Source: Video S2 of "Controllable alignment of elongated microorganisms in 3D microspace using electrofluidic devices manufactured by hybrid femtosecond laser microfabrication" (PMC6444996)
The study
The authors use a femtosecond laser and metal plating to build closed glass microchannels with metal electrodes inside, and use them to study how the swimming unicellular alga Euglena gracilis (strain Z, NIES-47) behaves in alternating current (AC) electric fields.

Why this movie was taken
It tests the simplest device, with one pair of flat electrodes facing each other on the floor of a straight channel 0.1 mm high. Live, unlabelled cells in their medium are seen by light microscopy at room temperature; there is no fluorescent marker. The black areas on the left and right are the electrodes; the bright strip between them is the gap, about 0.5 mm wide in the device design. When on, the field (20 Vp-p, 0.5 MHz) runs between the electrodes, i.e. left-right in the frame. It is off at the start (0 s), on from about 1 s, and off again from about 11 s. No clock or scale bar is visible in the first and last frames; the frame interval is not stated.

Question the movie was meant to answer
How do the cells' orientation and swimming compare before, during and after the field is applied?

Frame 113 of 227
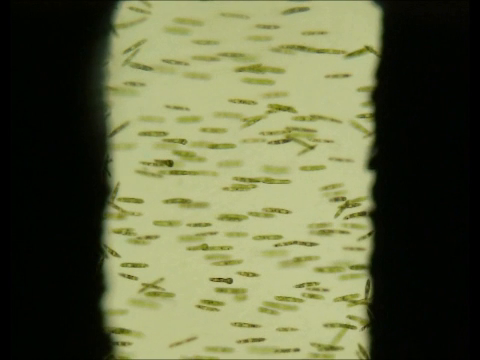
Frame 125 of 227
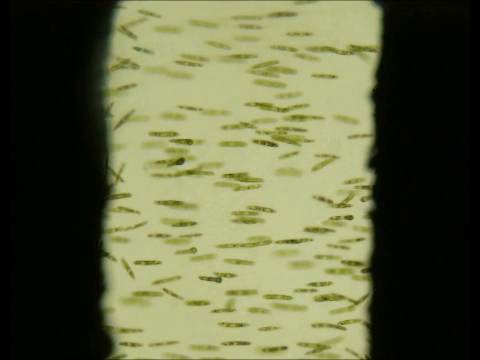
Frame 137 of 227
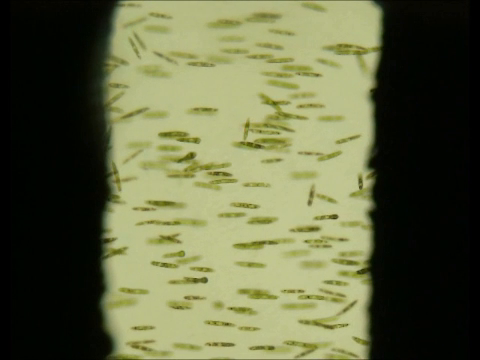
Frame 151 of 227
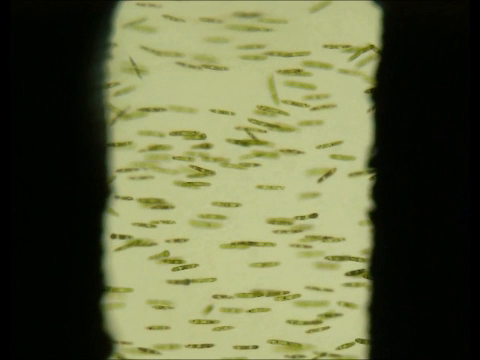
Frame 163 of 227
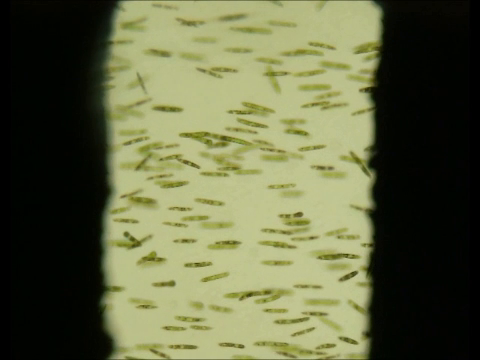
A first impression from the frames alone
One cell appears to turn back and forth repeatedly under the field, as a possible distinct steering state. The notes describe several escapes here as separate events. Read across the sheets, they look like one cell: tilted at 117, tilted the other way at 125, back at 130, crosswise at 136-143, oblique at 149, steep again at 155, past the axis at 162, and further tilted at 168. Level neighbours share the same region. A passive dipole should relax without overshoot at this scale, so repeated reversals suggest an internally driven turning cycle, perhaps wide helical swimming or the polygonal or spinning swimming known in Euglena after light changes. The field would then be revealing a behavioural state that differs between cells.

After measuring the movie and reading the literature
One Euglena keeps turning despite an aligning field
In one movie, one swimming alga swung off the line set by an electric field and back several times and twice turned right across it, which fits self-powered steering, though what times the turns was not tested.

The decisive tests of cause, seeing the flagellum and roll phase or changing voltage and light, cannot be run on these movies. What follows rests on one cell in one movie.

The field should hold each Euglena along the left-right axis. The reader suspected that one cell near the right electrode turned, returned and turned again, and that is confirmed. A short, dark-banded cell can be followed in every frame from about 87 to 185. It swings to about +40 degrees and snaps back at frames 100, 111, 121 and 129 (less there), once passing through the axis to -20. It then turns through perpendicular at 135-137, comes within 24 degrees of alignment at 148, and turns back through perpendicular at 155-157. The global alignment index stays near 0.7 or above until about frame 165, so both crossings happen with the field on. The last excursions, from 168, fall around or after switch-off.

A passive body should not overshoot its resting axis. The cell's returns (0.6-1.4 per unit) were also faster than relaxation at field onset (median 0.09), although that comparison picks its fastest moments. Active turning by the cell is the likely cause, about 85%. This is inference.

Timing by body roll is weaker, about 55%. Before the first flip the turns recur every 10.5 units (p = 0.006), about 0.65 s on an inferred clock, near the reported roll of about 1 Hz. Averaged spectra of level field-on and field-off cells in this movie peak near 10 units. Against this, the rhythm is not significant over frames 96-168 (p = 0.10), frames 133-185 show a slow 36-unit peak, S1 averages 15.6 units, and the strong wobblers average 7.4. Irregular active turning remains open.

The cell is unusual: 10 large reversals in 72 units against 0.46 per 100 in automatic field-on tracks, which use a stricter filter and contain identity errors. Six of 226 such tracks had three or more, including this one; the other five were not checked. A second cell swings and flips, but in a crowd. A separate behavioural state is therefore not established. Contact with a neighbour may have aided the first flip; the turn at 154-164 had only a blurred cell beneath.

The source paper reports 96.6% alignment and direction set by the initial angle in most cases; Figs 2, 3 and 7 and the supplement text do not describe this exception. The nearest work, PMC11588070, describes roll-related turning and polygonal swimming under light. What is left as new is one cell doing something similar repeatedly against an aligning AC field.

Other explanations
1. Identity swaps: under 3%. Every-frame crops are continuous and the banded body is distinctive.
2. Passive wobble or varying field: about 5%. Against: overshoot, and the global alignment stays high. The speed argument is biased as stated.
3. Contacts or hydrodynamic kicks from neighbours: about 15% as main cause. For: a green cell touches its rear around 131-146, spanning the first flip, and it passes others at 99-102 and 110-125. Against: the 154-164 turn has only a blurred cell underneath.
4. Pure 3D projection of a fixed helical cone: about 8%. It could explain the early 0 to +40 swings, not a roughly 156 deg net turn and return. Depth was not measured.
5. Locally weaker field or cell height: possible contributor, not measured. The flip was 50-60 px from the electrode.
6. Active turns not locked to roll (irregular tumbling-like turns): about 30%. Favoured by the lost rhythm after frame 133.
7. A distinct long-lived steering state: 10-15%, overlapping with 6; one cell cannot decide.

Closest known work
NEAREST: PMC11588070 (opened, passages). Euglena rolls at about 1 Hz and switches between swimming and turning beats, giving helical, polygonal and spinning swimming (citing Tsang 2018, not opened). Same: active, roll-related turning. Differs: light-driven, no electric field. Left as new: one cell making such turns repeatedly against an AC aligning field.
PMC8075587 (opened, passages): helical path with one body turn per helix turn, radius about 1.4 um. Differs: small wobble, no field.
PMC5325543 (opened, passages): cells differ in on-site rotation, tumbling or circling under blue light. Differs: no field.
PMC9986316 (opened, passages): helical motion averaged out; cites polygonal orbits.
PMC6444996 (source, opened): alignment, no such cell described.
PMC5740643 (Rossi 2017): tried, not available. Searches in checks found no report of Euglena crossing an AC aligning field; the source's ref 36 was not read.

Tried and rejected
Identity swaps: rejected. Purely passive relaxation: rejected mainly by overshoot. One steady rhythm over the whole episode: not supported (p = 0.10 for 96-168; 36-unit peak for 133-185). A common rhythm in all cells: not supported (S1 15.6, wobblers 7.4 units). Immobile-cell control: failed, 1 track. Automatic count of crosswise cells: many hits were round-ended or overlapping cells, so no escape rate is claimed. Second cell: the turn is visible, but fitted angles in 123-131 and 141-148 are unreliable because it crosses others. First crop was misplaced.

